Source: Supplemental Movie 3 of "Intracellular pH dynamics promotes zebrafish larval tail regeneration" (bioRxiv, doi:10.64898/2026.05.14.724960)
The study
The authors amputate the tails of 3-day-old zebrafish larvae, follow intracellular pH during regrowth, and test what happens when pH regulation is disturbed, for example with EIPA, a drug that inhibits Na+/H+ exchangers. One part tracks neutrophils, early-arriving immune cells at a wound.

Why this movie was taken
It is the pre-amputation recording of an EIPA-treated larva; other movies show DMSO controls and tails after amputation. The larva is Tg(mpx:dendra2); Tg(cdh1:cdh1-tdTomato), anaesthetised, mounted in agarose and kept in 200 µM EIPA. The tail is not amputated. Orange: neutrophils (mpx:dendra2). Grey: cell membranes (cdh1-tdTomato, tagged E-cadherin). Single panel; each frame is a maximum projection of a spinning-disk confocal Z-stack (2-3 µm sections), registered over time. 10 frames, 2 min apart, 0 to 18 min (printed clock, hh:mm), at room temperature. Scale bar 50 µm. The drug is not printed on the frames; it comes from the caption.

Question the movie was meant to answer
Where are neutrophils in an unamputated tail in EIPA, and how, if at all, do they move over this period?

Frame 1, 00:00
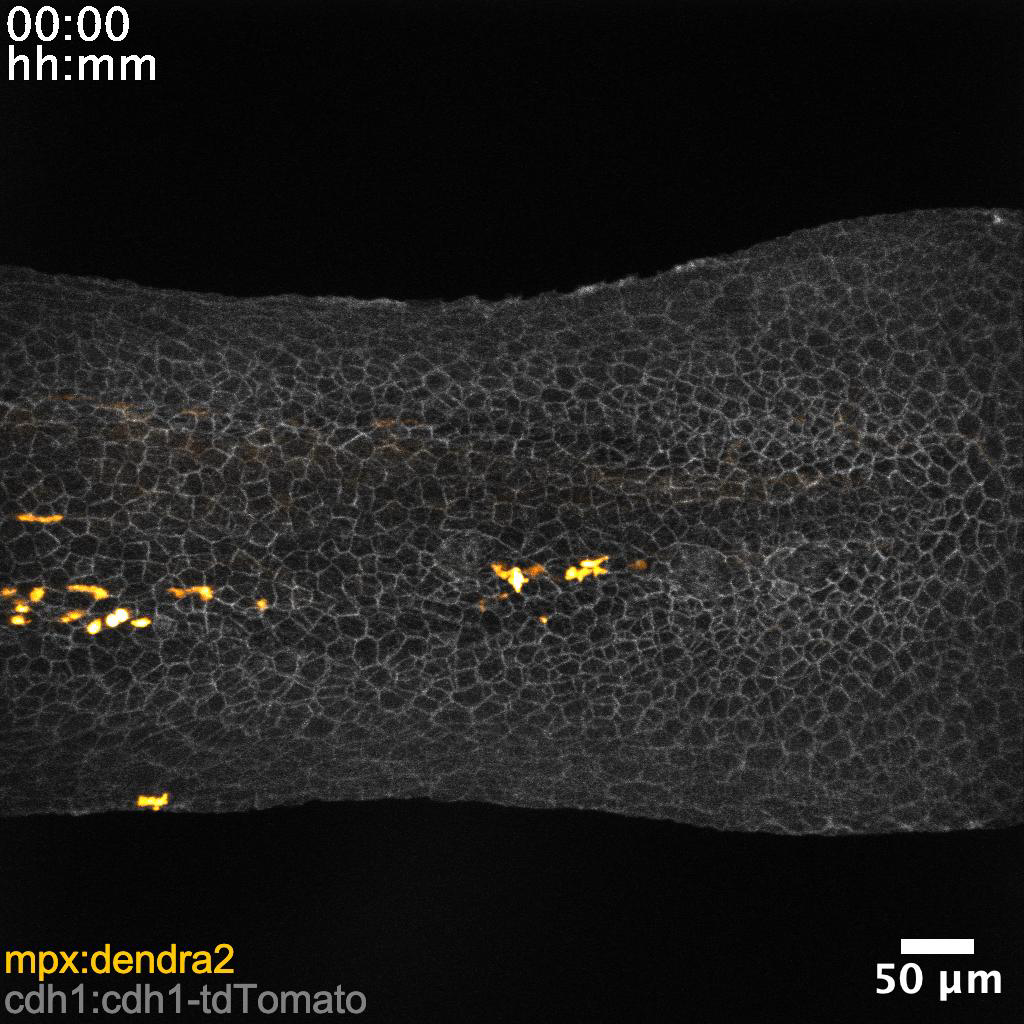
The intact tail of this 3-day-old larva is a sheet of skin wrapped around muscle, notochord and vessels, with neutrophils held in reserve beneath. E-cadherin outlines closely joined polygonal epidermal cells with no gap in view, so the barrier is closed and there is no visible source of wound signals. At this age, neutrophils are known to gather in the caudal haematopoietic tissue, a niche around the ventral tail vein, and a few patrol elsewhere. After injury, cues such as hydrogen peroxide and chemokines draw them to the wound.

EIPA blocks Na+/H+ exchangers, which export protons and, in other migrating cells, support actin-driven protrusion. This recording asks whether the drug alone mobilises, scatters or stalls neutrophils before amputation. It does not measure pH.

Most mpx:dendra2 cells lie in a band ventral to the midline, crowded toward the trunk with a smaller group farther tailward, probably in or near that niche. One elongated cell sits nearer the midline, and another irregular one lies at the ventral fin margin. Rounded and stretched shapes coexist, so some cells may be crawling or squeezed along tissue planes, but a single frame cannot show movement. The faint dorsal streaks are probably background rather than neutrophils.

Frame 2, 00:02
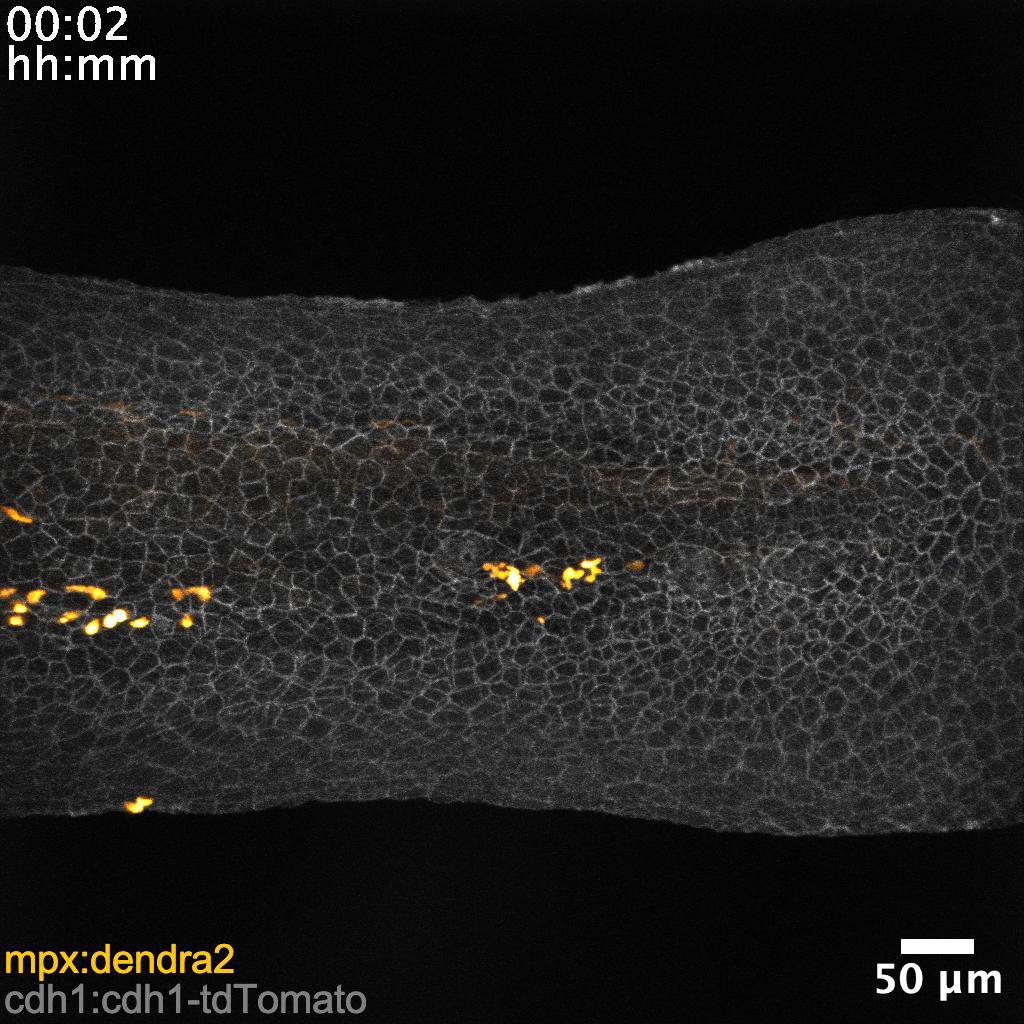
A few neutrophils are crawling in this uninjured tail while most hold position, so EIPA has not stopped all motility. The elongated cell near the midline travels at least 15 µm toward the trunk, tilting as its front reaches the edge of view, and the one at the ventral fin margin moves about 9 µm the same way while changing outline. Several µm/min fits amoeboid crawling, in which actin protrusion at the front is coupled to contraction at the rear; both displacements remain after the slight trunkward drift of the whole tissue is allowed for.

The crowded ventral cells barely move, probably because they are retained in the niche, although the tailward group remodels its lobes in place. One small cell disappears from this band and another appears about 50 µm trunkward. If they are the same cell, it moved too fast for ordinary crawling, so blood flow, or two cells changing depth, is likelier.

The E-cadherin network remains continuous, and no neutrophils gather tailward. Two frames cannot separate patrol from directed movement, or show whether EIPA slows it.

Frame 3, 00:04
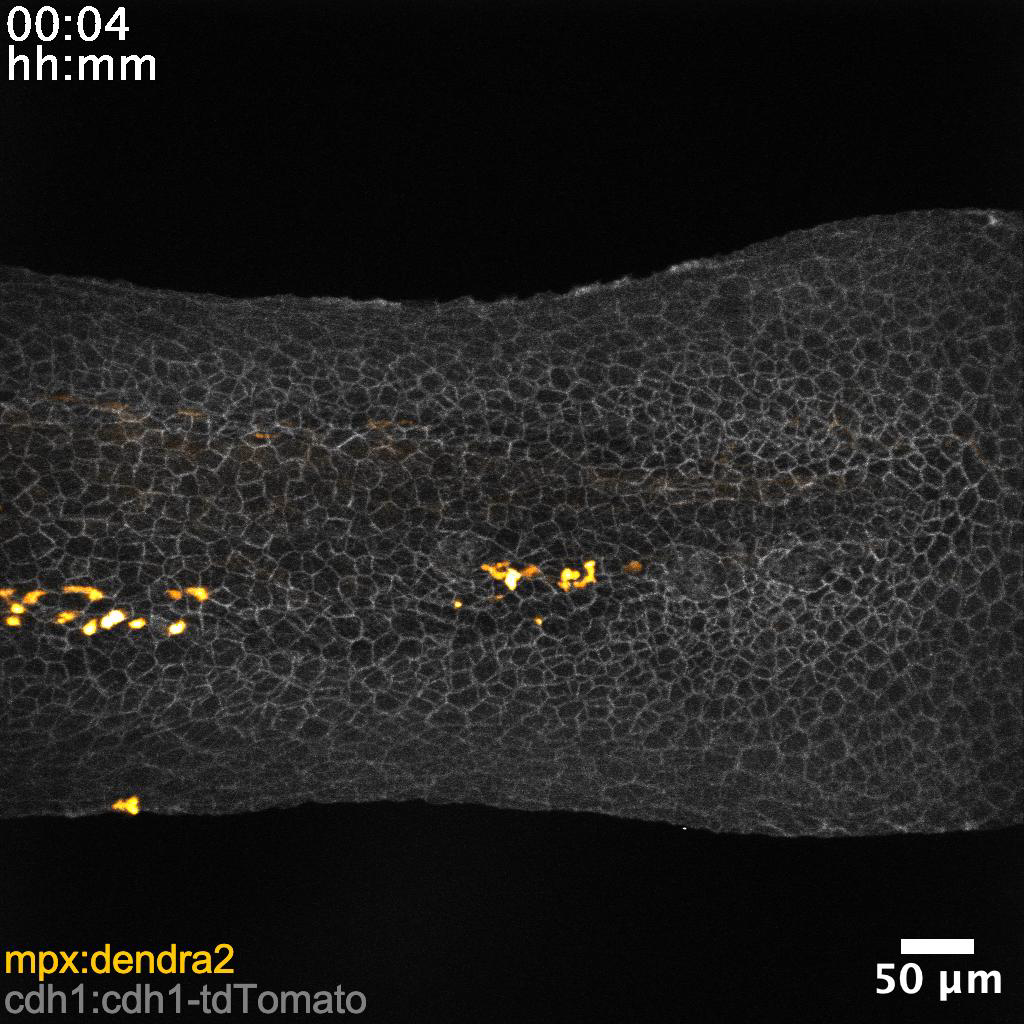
A small mobile subset keeps crawling through the unwounded tail while most neutrophils stay put. The fin-margin cell advances another 5-6 µm toward the trunk beyond tissue drift, and its outline now tapers trunkward behind a broad tailward end. Two successive steps in one direction, the second shorter, suggest persistent crawling at roughly 3-4 µm/min, with protrusion and rear contraction still coupled in EIPA. The elongated midline cell has all but left the view, probably by continuing trunkward, though a change of depth is possible.

Within the ventral band, one cell at the tailward end of the trunkward cluster shifts about 6 µm trunkward and ventrally and becomes larger and brighter, consistent with crawling while more of it enters the imaged depth. The tailward group bends and extends lobes without net travel, so retained cells can still remodel their edges.

A small bright body appears trunkward of that group, and a short streak appears dorsally; their origins are unclear. Epidermal junctions stay continuous, and no neutrophils advance tailward.

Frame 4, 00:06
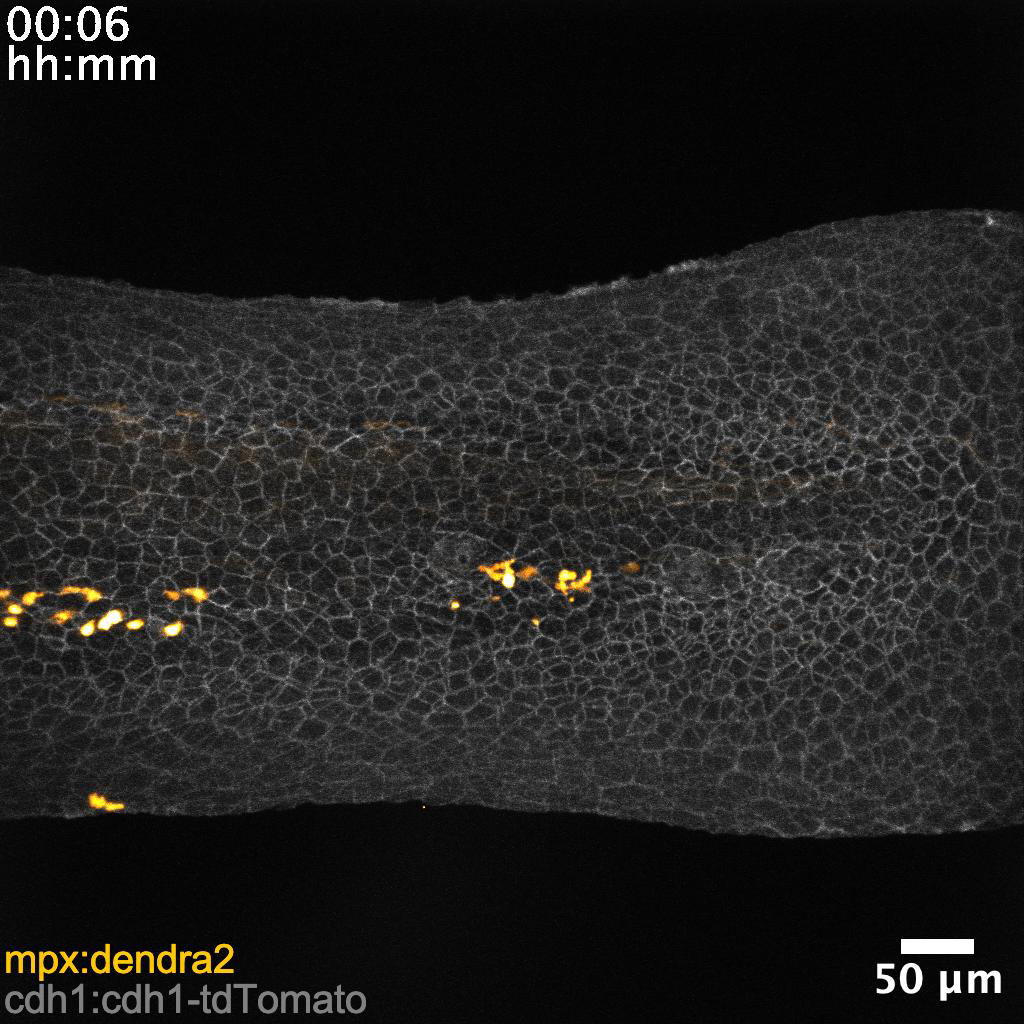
The fin-margin neutrophil has sped up and now looks like a polarised crawler, so EIPA still permits brisk amoeboid movement here. It covers about 15 µm trunkward along the margin after allowing for tissue drift, or 7-8 µm/min. Its bulk now lies at the trunkward front with a narrower tail behind, the reverse of its previous outline. The front gains about 14 µm but the rear only 8-9 µm, so the cell lengthens. Probably the thin leading protrusion took hold and the cell body flowed forward into it, leaving the rear still to be pulled in. A third step in the same direction strengthens the case for persistence, but one cell cannot reveal a guiding cue.

The ventral band moves only with the tissue. The cell that shifted within it last interval has paused, so its movement was brief. The tailward group again rearranges its lobes without leaving, and the small bright body beside it stays put. The short dorsal streak has vanished, perhaps a cell in transit or one changing depth. Epidermal junctions remain intact, with no tailward recruitment.

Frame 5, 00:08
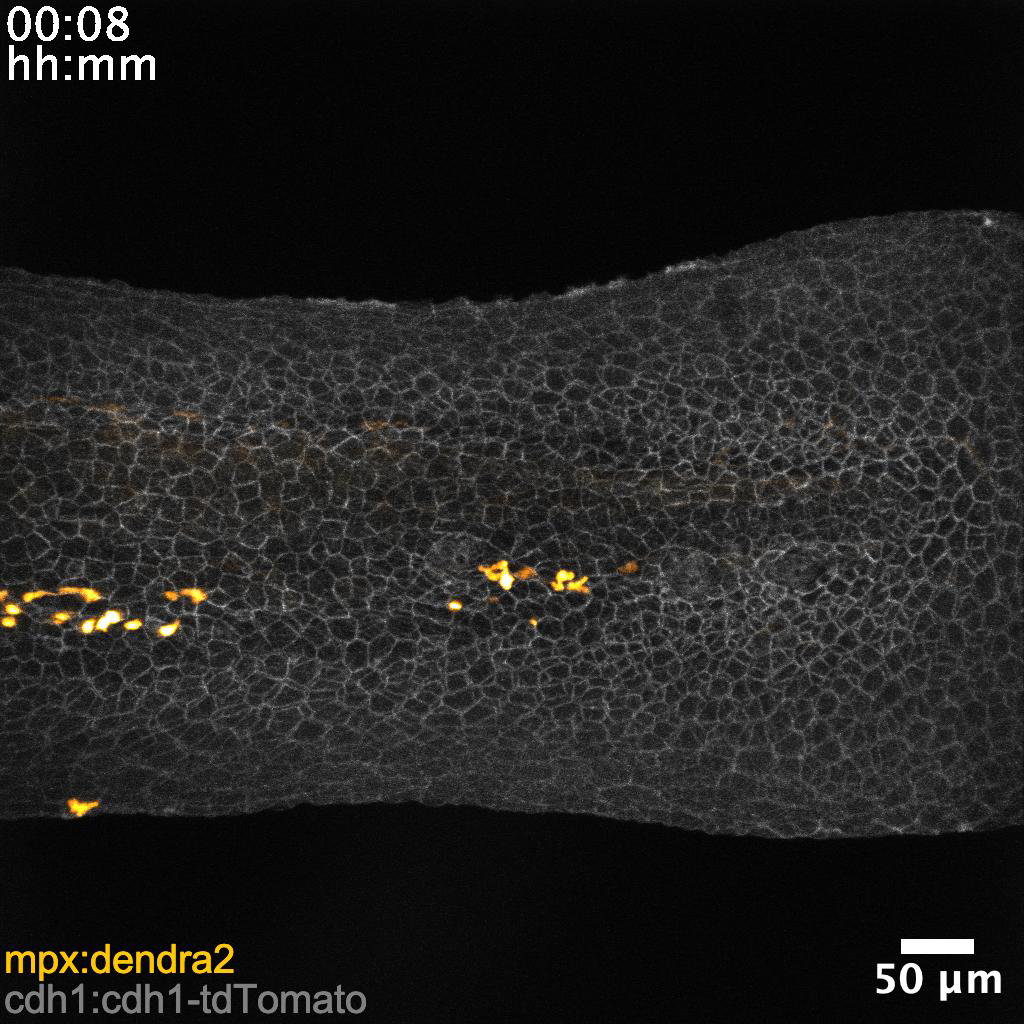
The fin-margin neutrophil is still crawling trunkward, taking a second fast step of about 14 µm after allowing for tissue drift, or roughly 7 µm/min. Its speed is therefore sustained in EIPA rather than a single lunge. Its outline is now forked, with two short lobes on the trunkward side and a narrow extension behind. In other migrating neutrophils, a split front reflects competing actin-rich protrusions, one of which usually wins and sets the next heading. That is probably happening here, but the actin itself is not labelled.

The ventral cells still hold their places while changing shape. The cell at the tailward end of the trunkward cluster stretches from rounded to tapered, its tip pointing dorsally and tailward, though its body shifts only 2-3 µm. Nearby, a compact cell elongates toward its neighbour. The small body beside the tailward group looks larger and brighter, probably because more of the cell has entered the imaged depth. Epidermal junctions stay intact, and no neutrophils move tailward.

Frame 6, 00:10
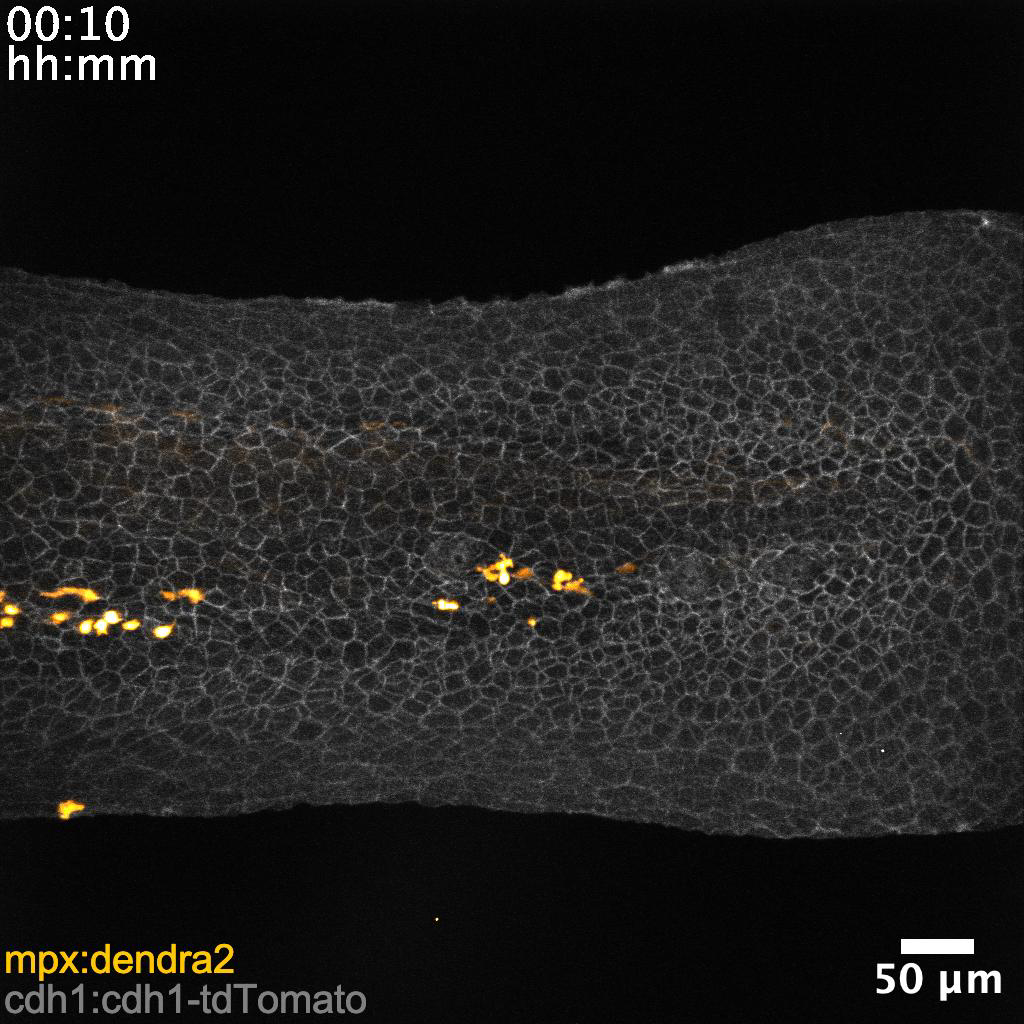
The fin-margin neutrophil slows as it resolves its forked front, while a previously static cell begins to stretch. The margin cell still moves trunkward, but only about 6-7 µm beyond tissue drift, or roughly 3 µm/min, half its last pace. Its two trunkward lobes have merged into a compact front with a short tailward point. One protrusion has probably been withdrawn or absorbed, with a brief loss of speed while the cell repolarises. Such stop-and-go motion is usual in neutrophils elsewhere, so one slow step is not evidence that EIPA is failing it.

The small body beside the tailward group now extends about 10 µm trunkward as two bright lobes joined by a narrow waist, consistent with early crawling, though two overlapping cells are possible. In the trunkward cluster, the compact cell that had reached out to its long neighbour vacates its place: its trunkward end shifts about 14 µm tailward, so it has probably crawled up against that neighbour and partly overlaps it, although a change of depth is possible. The tapered cell at the tailward end creeps 2-3 µm trunkward with its thinning tip left behind, so the tip may be a trailing process rather than a probe. The epidermis remains closed, and no neutrophils advance tailward.

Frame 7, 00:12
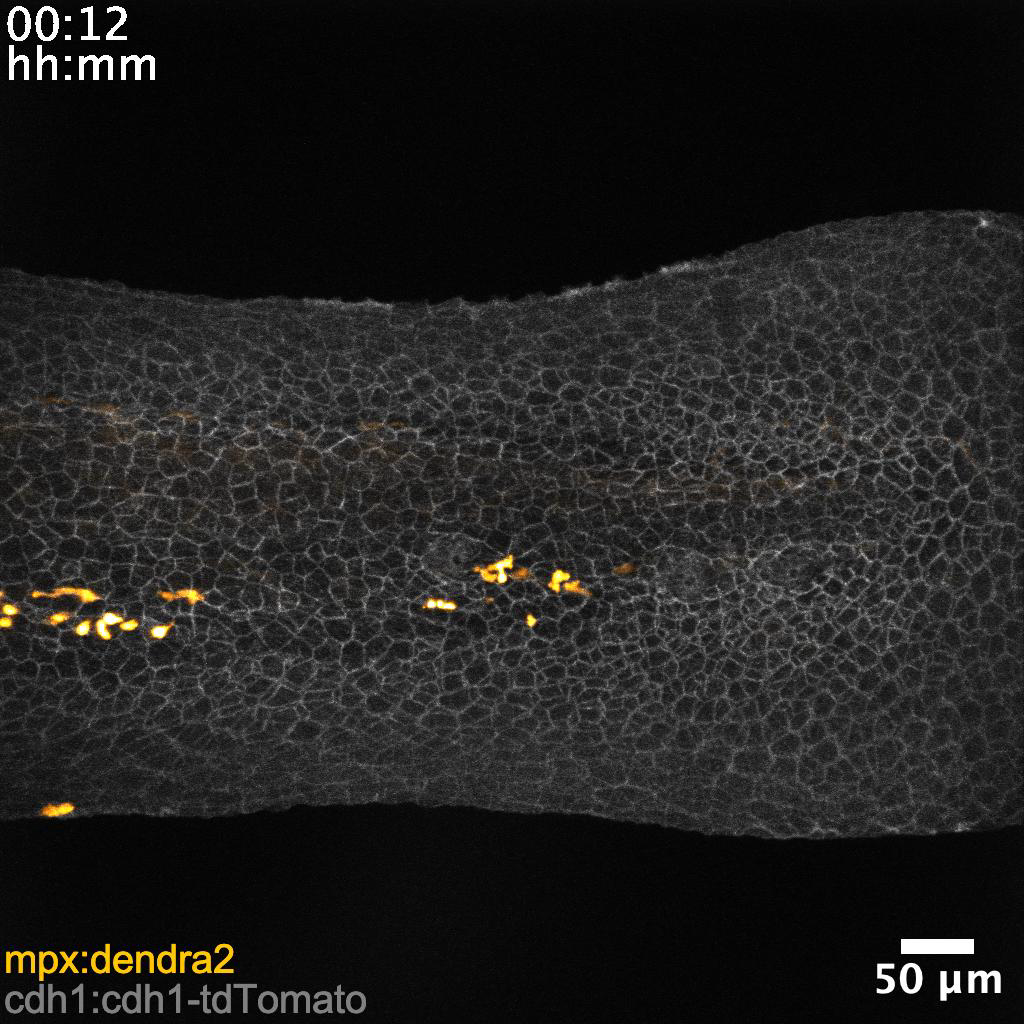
The fin-margin neutrophil keeps moving trunkward at about 3 µm/min beyond tissue drift, but it is now protruding faster than it retracts. Its front advances roughly 10-11 µm and its rear only about 6 µm, so the compact body becomes elongated along the margin. This supports repolarisation along the old heading after the fork; rear contraction probably lags the new protrusion. EIPA has therefore not prevented this cell from rebuilding a front.

The body beside the tailward group again extends its trunkward end, by about 6 µm beyond drift, while its opposite end hardly moves. Three bright lobes now lie in line, consistent with a cell threading a narrow space such as a vessel or tissue plane, though overlapping cells remain possible. Within the tailward group, the brightest mass shifts about 5 µm dorsally, into a lobe already reaching that way.

In the trunkward cluster, a process re-emerges about 4 µm from the trunkward side of the long neutrophil, probably the overlapping compact cell turning back. One rounded cell lengthens into a crescent, while the tapered cell keeps its tip and scarcely moves. Even in the ventral band, then, cells make short local excursions in EIPA. The epidermis stays closed, and no neutrophils move tailward.

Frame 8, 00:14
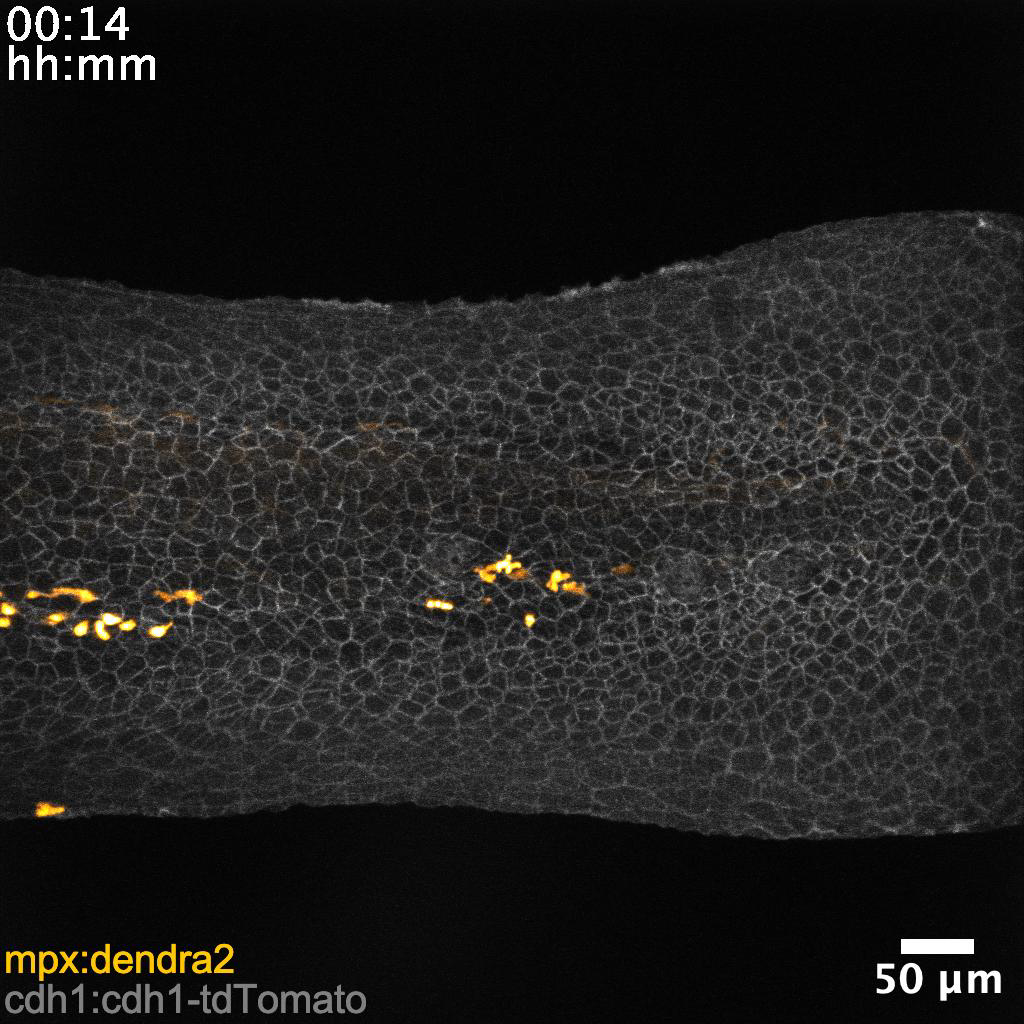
The fin-margin neutrophil is now pulling in its rear, completing the stretch-and-retract cycle begun in the previous interval. Its tailward end advances about 6 µm beyond tissue drift while its front gains only about 3 µm, so the cell shortens into a compact body, broad at the trunkward front with a tailward point. This supports the earlier inference that rear contraction, probably driven by actomyosin, was lagging behind protrusion. Net speed is still only about 3 µm/min, but the heading is unchanged, and EIPA has not uncoupled front from rear in this cell.

The three-lobed body beside the tailward group stops extending and withdraws its thin trunkward tip slightly, so its advance has stalled for now. Within that group, the brightest mass completes a dorsal shift of about 9 µm over two intervals and empties its former ventral position. This is probably one neutrophil flowing into its dorsal lobe, although its neighbours overlap.

In the trunkward cluster, the process beside the long neutrophil reaches a few micrometres farther trunkward and ends in a small bulb, probably the body of the compact cell emerging from overlap. The neighbouring tapered and crescent-shaped cells largely hold their forms. The skin stays closed, and no neutrophils move tailward.

